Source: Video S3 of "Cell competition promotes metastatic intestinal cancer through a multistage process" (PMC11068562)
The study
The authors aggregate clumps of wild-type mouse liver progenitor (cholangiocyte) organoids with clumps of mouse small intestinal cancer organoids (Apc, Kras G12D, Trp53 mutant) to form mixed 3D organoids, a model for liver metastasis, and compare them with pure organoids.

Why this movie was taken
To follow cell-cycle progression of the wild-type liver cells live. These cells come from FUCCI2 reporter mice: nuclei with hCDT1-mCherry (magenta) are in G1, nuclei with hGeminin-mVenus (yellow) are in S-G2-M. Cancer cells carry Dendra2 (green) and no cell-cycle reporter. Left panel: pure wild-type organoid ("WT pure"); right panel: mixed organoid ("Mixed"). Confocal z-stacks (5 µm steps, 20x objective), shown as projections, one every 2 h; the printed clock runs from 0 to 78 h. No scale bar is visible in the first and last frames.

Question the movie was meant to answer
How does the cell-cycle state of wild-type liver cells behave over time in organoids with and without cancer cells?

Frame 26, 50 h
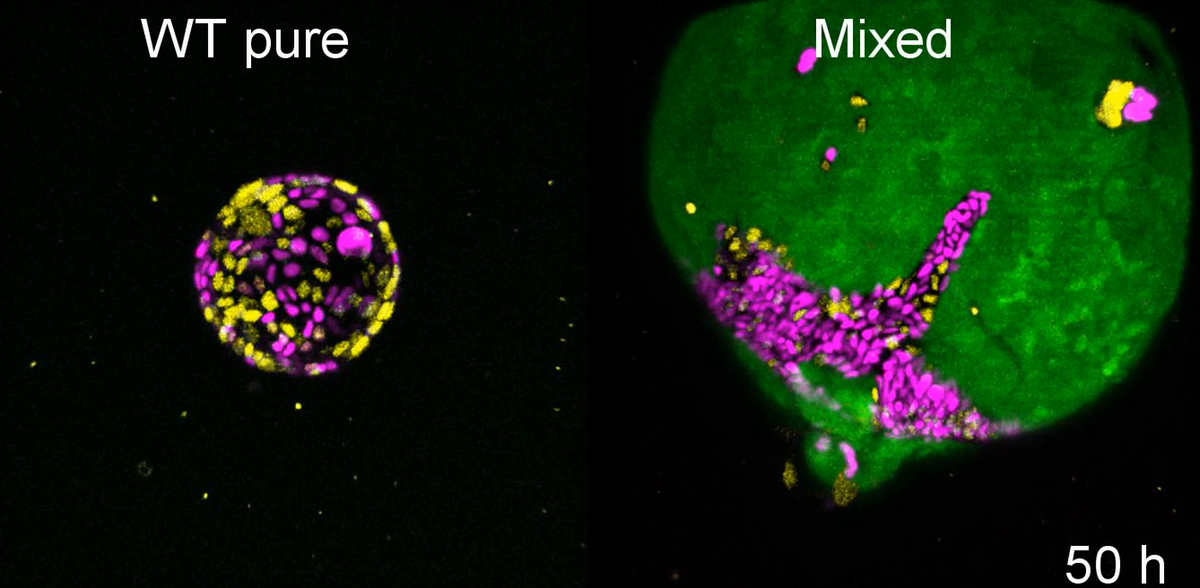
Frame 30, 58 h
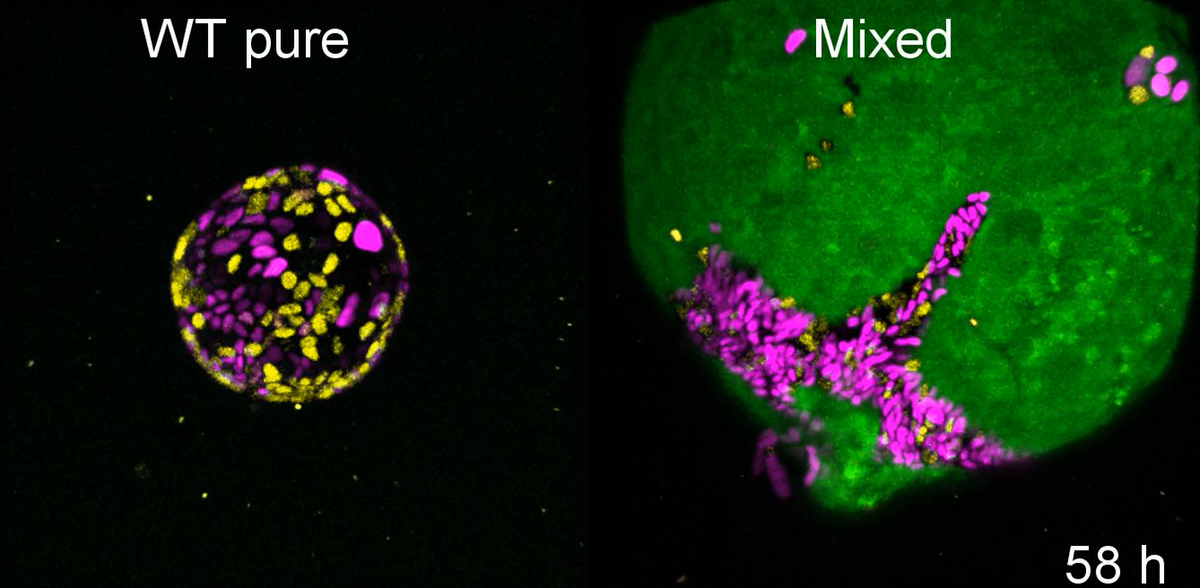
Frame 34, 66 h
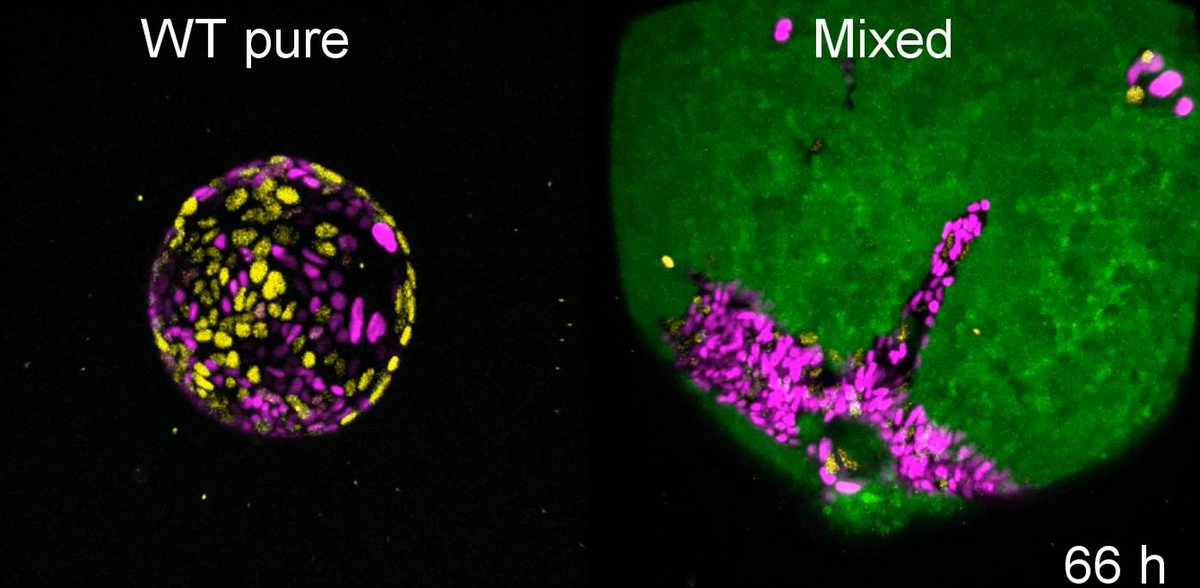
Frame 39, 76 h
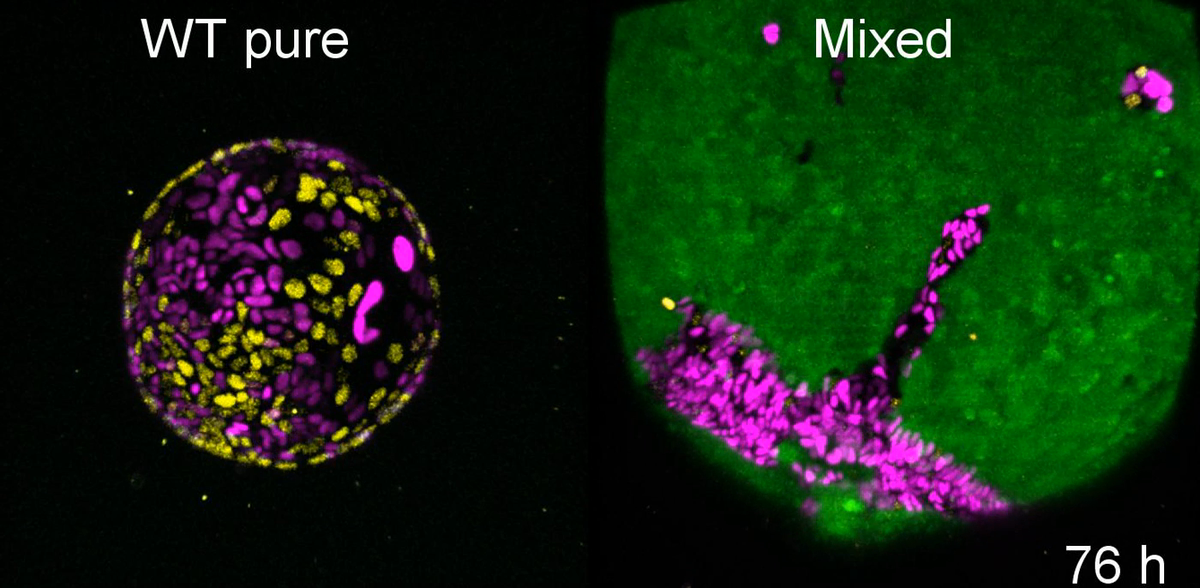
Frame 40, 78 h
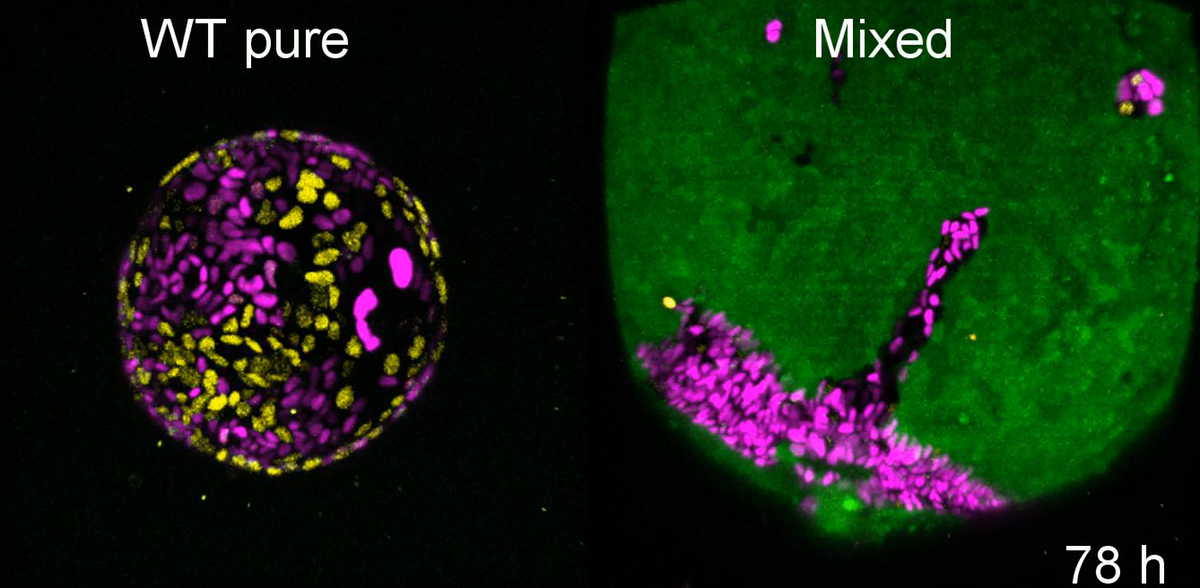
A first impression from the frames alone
Arm cells stay in G1 even after the arm becomes sparse and drawn out. Frames: the arm, filled with nuclei at 40-46 h, becomes a thin, spaced-out line by 72-78 h with dark room between nuclei, yet those nuclei stay strongly hCDT1-positive and almost none gains hGeminin. Knowledge: if crowding alone held cells in G1, local thinning or stretch would be expected to allow re-entry, as in other epithelia. Inference: low nuclear density is not enough to restart these cells, which weakens a pure density explanation and suggests deeper quiescence, limiting growth factor or ligand near the cancer, or compression not visible as nuclear density. Only about 6-12 h of sparse state is seen, so late re-entry remains possible.

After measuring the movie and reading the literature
Gaps in a liver-cell arm: cause unresolved
In a strip of normal liver cells squeezed between cancer cells, no cell is seen restarting division late in the movie, but the gaps that make the strip look sparse come from a mix of cells losing their colour and, at the base, cells moving apart, so the movie cannot show that extra room fails to restart cells.

The decisive test cannot be run: no label in this movie marks every nucleus, so true density of the arm is unknown. Everything below concerns one arm in one organoid.

The first reader saw this strand of wild-type cells become sparse between about 62 and 78 h while staying in G1, and took this as evidence against crowding as the only brake.

The colours are right. Yellow nuclei in the base window fall from 5 at 62 h to none in 4 of 4 frames at 72-78 h, while the pure organoid measured with the same code keeps 0.24-0.37 yellow. Visible nuclei thin out in the base and middle, but the tip stays packed.

What makes the dark room? I first thought mainly fading yellow cells. Measurement supports this only in part. Of 5 yellow nuclei followed from 62 h, 3 ended at mostly dark positions, 1 at a magenta position and 1 at a mixed one. The authors point to this same arm at 60-72 h for cells that lost both markers, which they call putative G0. But the areas tell a second story. From 62 to 66 h, yellow area dropped from 846 to 113 px while dark area stayed level, magenta rose and the strip shrank. From 68 to 78 h, dark grew from 916 to 1597 px while magenta fell from 1457 to 899 and only 122 px of yellow remained to lose. Late darkness therefore mostly replaces magenta, by nuclei moving out or losing hCDT1.

Is the arm pulled out? Eighteen nuclei linked over 66-78 h show no overall stretch (axial slope 1.02), with slight local spreading (median 1.13; 40 of 56 close pairs further apart). The lowest base, where nuclei seem to part by eye, was barely tracked.

So I hold a mixed origin most likely, 55%: unlabelled cells plus local separation, with cell loss and a lumen as live rivals. Wild-type nuclei counted with a nuclear label still increase on average in mixed organoids to 70 h, but that does not speak for one arm. In other movies, patches stay filled in 2 of 3 and fragment in 1.

Timing also limits the argument. A doubling time near 22 h, inferred from 4.5-fold expansion in two days, makes 6-12 h without S phase weak evidence. Compaction, ligand shortage, already modelled for this dataset, and differentiation all remain possible.

One practical note: the mixed panel printed as 78 h in Figure 3H' appears, by eye, to repeat the 52 h panel.

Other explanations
1. Nuclei really move apart at the base as band and arm separate, with few hidden nuclei, remaining cells G1: about 20%. FOR: late dark growth replaces magenta; 40 of 56 close pairs further apart; base nuclei move down by eye. AGAINST: axial slope 1.02; middle/upper base ratio only 1.03; tip packed.
2. Loss of cells (death, extrusion, exit): about 15%. FOR: total base-window area fell from 3804 px (54 h) to 2496 px (78 h); the middle narrows; speckled yellow remnants. AGAINST: no dispersing bright debris at 2 h spacing; the paper says the initial effect on progenitors is not apoptosis.
3. Lumen or fluid gap: about 8%. FOR: a rounded dark region lined by nuclei at 72-78 h. AGAINST: labelled nuclei filled it 10 h earlier.
4. Focus, bleaching or display scaling: about 2%. Neighbouring nuclei stay sharp and the pure panel keeps its yellow.
Whether arrest is held by compaction, ligand shortage or differentiation cannot be separated here.

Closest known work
Nearest: PMC11068562 (source, opened), same movie: G1 accumulation and double-negative cells on this arm. Left as new: only the thinning and local spreading of this one arm, of unresolved cause.
PMC13535163 (passages opened): models this dataset by competition for secreted ligands setting G1 speed; covers the reader's ligand idea at population level, without the arm.
PMC8242012 (passages opened): FUCCI2 cells slowed or arrested by mild osmotic pressure recover on release, those under strong pressure do not; recovery followed about 90 h. Different cells and stimulus.
PMC8278394 (passages opened): the group's gut organoid competition, apoptosis-dependent.
PMC9537338 (abstract only): FUCCI-negative endothelial cells read as early G1.
PMC5390311, PMC6063886 (abstracts only): contact inhibition and YAP.

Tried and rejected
My first version said the gaps open mainly where yellow nuclei fade, with no matching gain of magenta. The tip-anchored areas contradict this (62-66 h magenta rose, dark did not), so I narrowed it and lowered 75% to 55%. Nearest-neighbour spacing and automatic magenta counts undercount touching nuclei. A row-by-row mask leaked into the band. Residual haze in the dark area does not separate cytoplasm from out-of-focus light. No micrometre scale, as the movie has no scale bar. Searches on stretch or crowding and cycle re-entry gave no direct match.

